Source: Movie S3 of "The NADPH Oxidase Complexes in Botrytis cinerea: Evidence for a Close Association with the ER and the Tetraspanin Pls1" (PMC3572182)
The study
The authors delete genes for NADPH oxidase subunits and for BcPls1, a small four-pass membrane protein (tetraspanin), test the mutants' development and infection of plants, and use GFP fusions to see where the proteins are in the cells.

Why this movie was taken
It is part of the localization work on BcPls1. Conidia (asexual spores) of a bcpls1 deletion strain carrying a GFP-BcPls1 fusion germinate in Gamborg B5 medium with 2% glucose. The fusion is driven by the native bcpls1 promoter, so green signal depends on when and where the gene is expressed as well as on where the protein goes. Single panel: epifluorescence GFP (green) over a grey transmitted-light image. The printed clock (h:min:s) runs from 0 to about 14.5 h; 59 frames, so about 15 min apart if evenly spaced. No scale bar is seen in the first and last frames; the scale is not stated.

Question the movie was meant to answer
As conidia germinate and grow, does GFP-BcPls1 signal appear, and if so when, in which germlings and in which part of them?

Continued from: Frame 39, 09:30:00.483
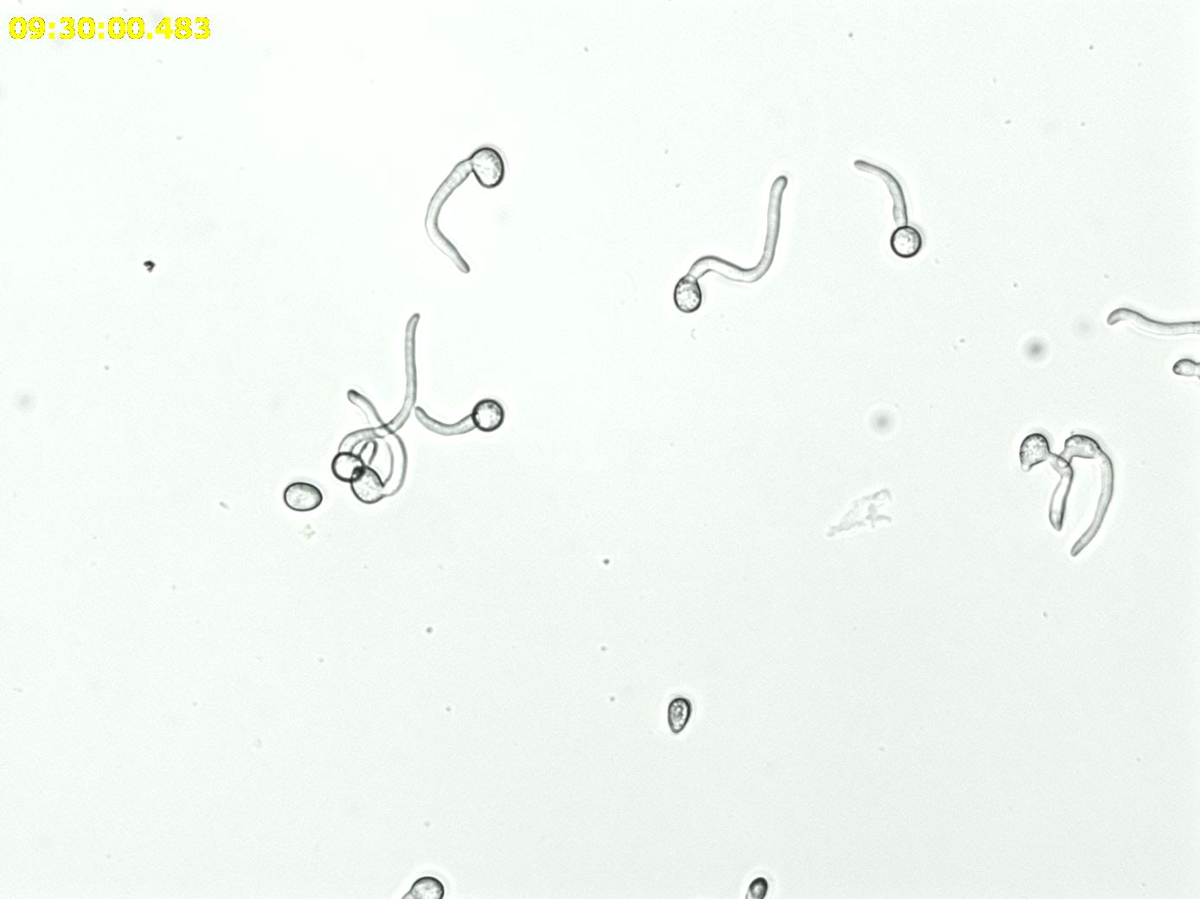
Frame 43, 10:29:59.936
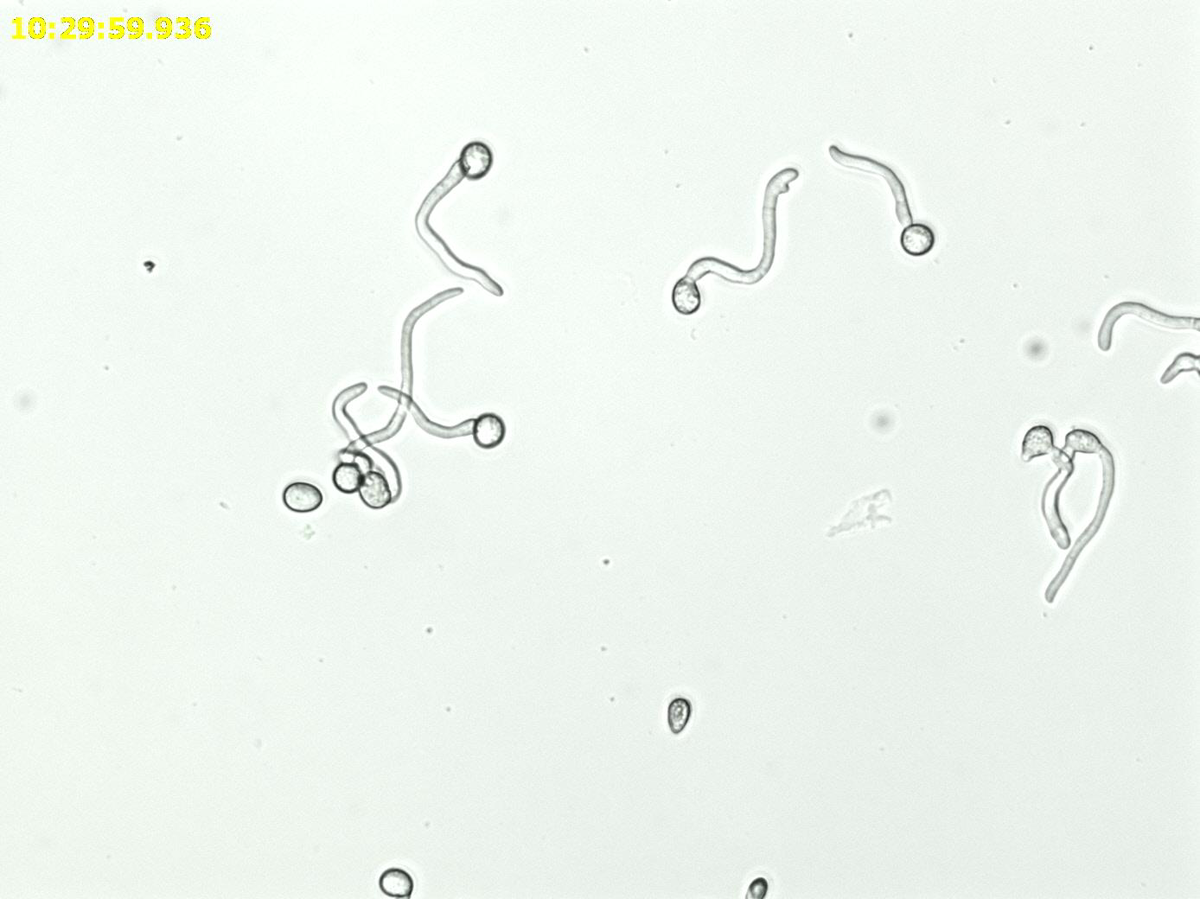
Several tips now change course or stop, and one germling walls off its apex. The upper central germling bends, puts out a small lobe just behind its tip from about 09:45 and slows; at 10:30 a thin cross-line, probably a new septum, appears across the tube behind the lobe. An apical cell is thus probably being partitioned as extension fades, which fits either an apical branch or the start of an appressorium-like structure. In the distant pair, the rounder spore's tube also nearly stops from about 10:00, beside the neighbour's longer tube.

The touching pair's longest tube turns and grows well over a spore length; its other visible tube hooks first, then extends along the new course. These tips have probably moved their vesicle supply to one side of the apex. The conidium nearest the touching pair sends its tube across the pair's long tube without stopping, so this meeting brings no growth-ending fusion. The long tube and the large conidium's tube come within about half a spore length, but attraction is not shown.

The tapered spore remains unpolarised. No GFP-BcPls1 is discernible, though bright transmitted light could hide it.

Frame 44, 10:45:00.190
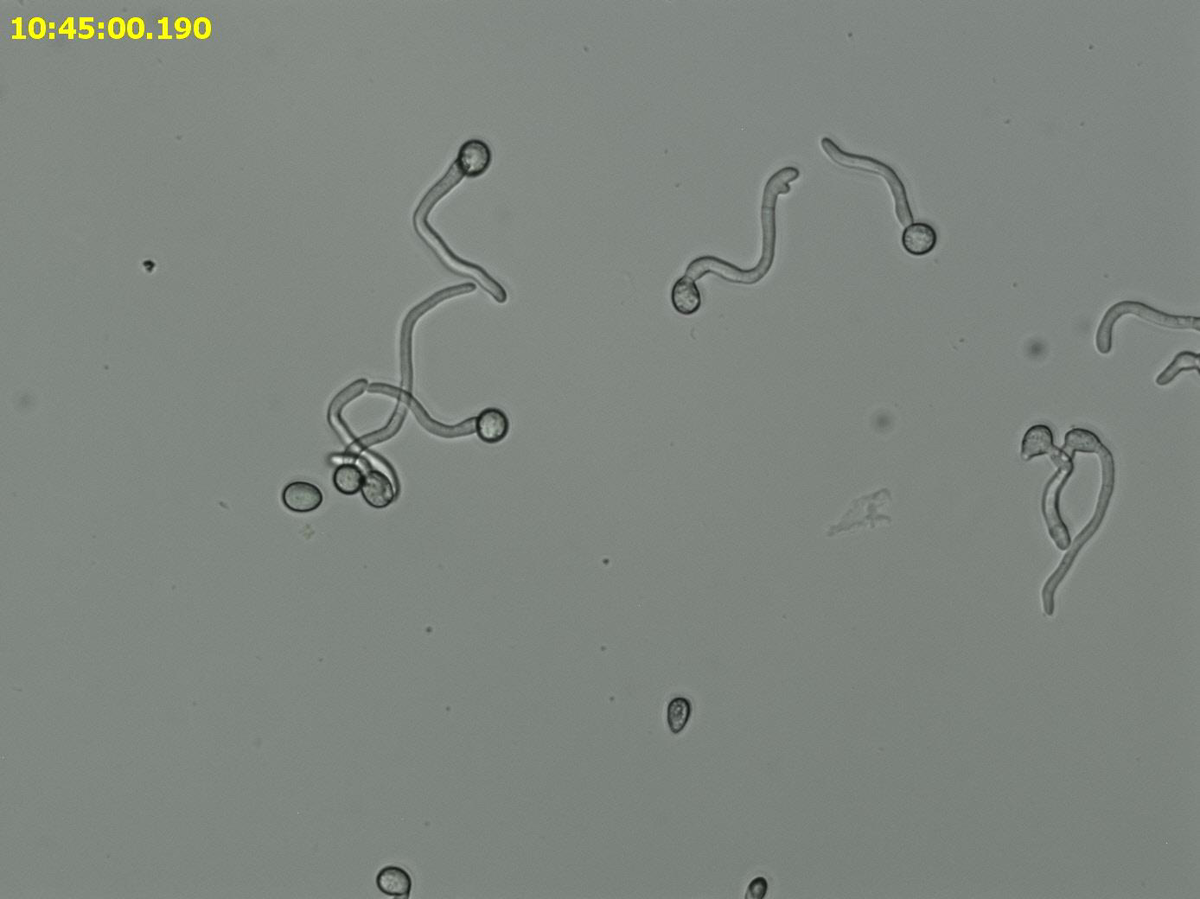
The germlings grow on into a closer network, and two pairs of tubes now meet. The tube from the conidium nearest the touching pair, having crossed the pair's long tube, extends about a third of a spore length until its tip appears to abut that of the pair's hooked tube. Facing tips suggest mutual steering, but chance or overlap at different depths remains possible. The long tube meanwhile reaches or nearly reaches the large conidium's tube just behind its apex. Fusion is not visible at either meeting. In other *B. cinerea* work, the NoxA complex controls conidial anastomosis tubes, the specialised hyphae through which germlings fuse (PMC5611593).

The upper central germling's lobed tip barely advances, and the probable septum behind it stays in place. The rounder distant spore's tube also stays stopped, while its neighbour's longer tube keeps extending and turns. The tapered spore is still unpolarised.

The transmitted light is dimmer here, yet no GFP-BcPls1 is discernible in the lobed, stopped or meeting tips. Any strong earlier signal would therefore have had to disappear, which makes masking an unlikely explanation for the dark tubes before now.

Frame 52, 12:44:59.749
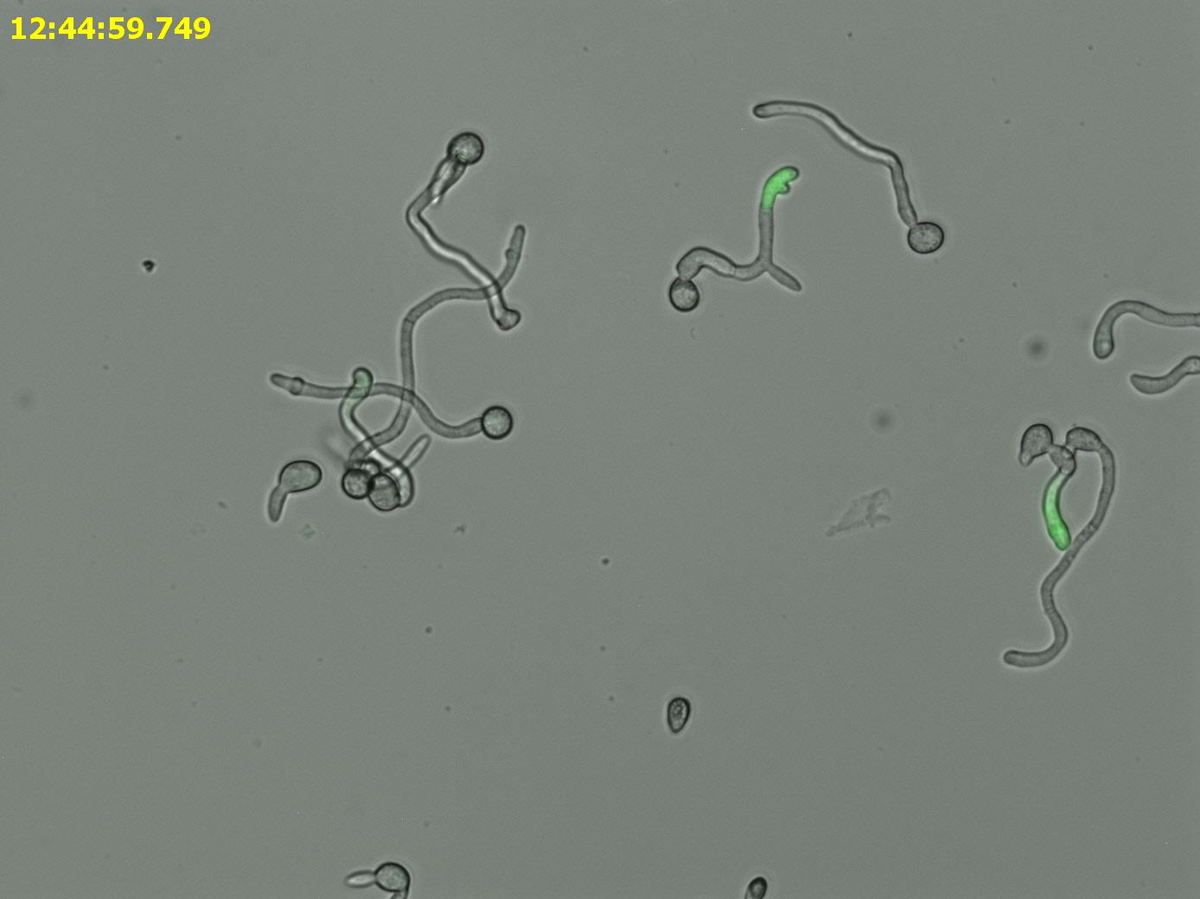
Some germlings now accumulate GFP-BcPls1, and they do so where tip growth has stopped. The rounder distant spore's stalled tube becomes positive first, at about 11:15, closely followed by the upper central germling's lobed tip. Both brighten steadily, as expected if expression has switched on. The touching pair's hooked tip swells where another tube crosses it and follows from about 12:15. Still-extending tubes remain dark, so age alone is a poor explanation. Reporter work has found BcPls1 expression in germ tubes as well as appressoria on artificial surfaces (PMC10003348), so darkness here means below detection.

In the lobed germling the signal ends at the cross-line seen since 10:30, so an existing septum probably separates an apical cell that alone expresses or retains the protein. The signal fills it diffusely, perhaps on internal membranes.

Behind that boundary a branch emerges from the dark bend at 12:00. The tapered spore germinates and one touching spore and an edge germling begin new tubes then too, all dark; the large conidium started a second tube earlier. Both earlier meetings were crossings without visible fusion.

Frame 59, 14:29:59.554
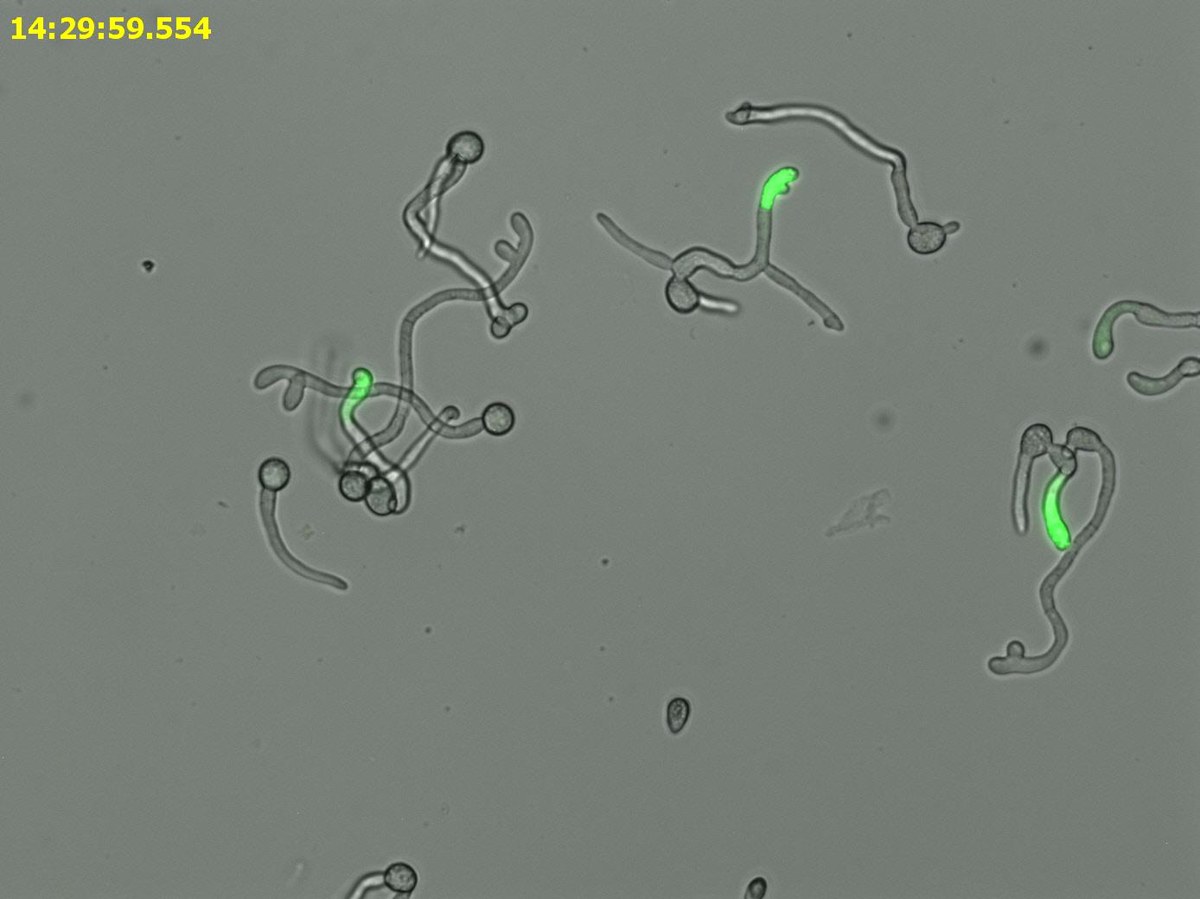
GFP-BcPls1 keeps accumulating in stopped apical cells, and more join them. The lobed apex and the distant pair's short tube become intensely positive, and the hooked tip goes from faint to bright. At the field's edge a swollen, stationary curved tip rises from about 12:45-13:00, and its neighbour is barely positive by 14:30. In the lobed germling the probable septum still marks a sharp drop; only a trace, about a twentieth as strong, appears behind it from 13:30. The signal is too bright to resolve membranes.

Growth meanwhile proceeds from dark parts. The lobed germling adds a tube near its base by 13:00 and another from the spore by 13:30. The rounder distant spore's long-arrested stub extends from 13:00, and the late starter's spore begins a second tube by 14:30.

Stopping or lobing is not sufficient, however. The large conidium's tip broadened at 12:00 and formed two lobes yet stays dark 2.5 hours later, and other lobed tips stay dark too. In the first germling signal followed lobing within about an hour and a half, so dark lobed tips are probably branching or differentiating differently, rather than simply waiting.

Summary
*Botrytis* conidia are dormant dispersal cells that swell when wakened, choose a polarity site and grow by tip secretion. Here the spores swelled gradually over about four hours, and the first germ tubes emerged around 04:45. Others followed at staggered times: one poorly swelling spore waited until 12:00, another collapsed at 08:15 and probably died, and an edge conidium with weak signal at time zero never visibly germinated. Its signal faded within an hour, which fits leftover protein or autofluorescence better than early expression.

Tubes extended to several spore lengths without detectable GFP-BcPls1. By 10:30 one apex had slowed, lobed and gained a probable septum, and a tube of the distant pair had stopped. From about 11:15 these two accumulated the fusion protein, and further stopped tips joined by 14:30. Meanwhile dark parts of many germlings sent out new tubes. The probable logic is that some apices stop, become separate cells and differentiate toward penetration, while the rest keeps foraging. Elsewhere, *B. cinerea* germ tubes on flat artificial surfaces paused, divided and swelled into appressorium-like tips mainly after 12 hours (PMC9650585), and pls1 mutants still made appressoria but could not penetrate (PMC2278132). Penetration was not tested here.

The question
The movie answers this partly: clearly for timing and cell region, not for subcellular location. GFP-BcPls1 appears late, from about 11:15, and is intense by 14:30. It occurs in only some germlings, in apical segments or short tubes that have stopped advancing; spore bodies and extending tubes stay dark. The frame at 06:00 shows young tubes without signal, 10:45 shows the lobed apex still dark in dim light, and 14:30 shows the positive tips.

Bright transmitted light at 05:45 and from 06:30 to 10:30 could hide a transient signal, but the dim frames at 10:45 and 11:00 show that none had built up. The intense late signal obscures membranes. Without an untagged control or a separate promoter reporter, autofluorescence and regulation by protein turnover are not formally excluded.

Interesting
1. Neighbouring parts of one germling differ sharply in GFP-BcPls1, and the boundary coincides with a cross-line that was visible about 45 minutes before the signal. A septum probably isolates an apical cell with its own expression program; I am confident of the boundary, fairly confident of the septum, less of whether expression or retention makes the difference. Septum staining, a nuclear-targeted GFP under the bcpls1 promoter and photobleaching across the boundary would separate these.

2. Growth restarts from the bend, base and spore of the lobed germling, but the touching pair, the large conidium, an edge germling, the rounder distant spore and the late starter also make new tubes, several without any positive tip. The GFP-BcNoxR strain of Movie S1 makes second tubes from about 11:15 too. A general age- or medium-dependent program is therefore at least as likely as release by one arrested apex. Four new outgrowths began at 12:00, which could reflect a shared cue; low confidence. Laser-arresting healthy tips early while imaging a secretory-vesicle marker would test whether arrest alone is sufficient.

3. Lobed tips have different outcomes: one became positive within about an hour and a half, while another stayed dark for 2.5 hours. Two of the first three positive tips stopped beside or under another tube, so contact may contribute, although the crossing tubes stayed dark and the lobed tip had no neighbour; low confidence. Longer imaging at different spore densities and on hard and soft surfaces, followed by scoring penetration of onion epidermis, could distinguish branching from appressorium-like fates.

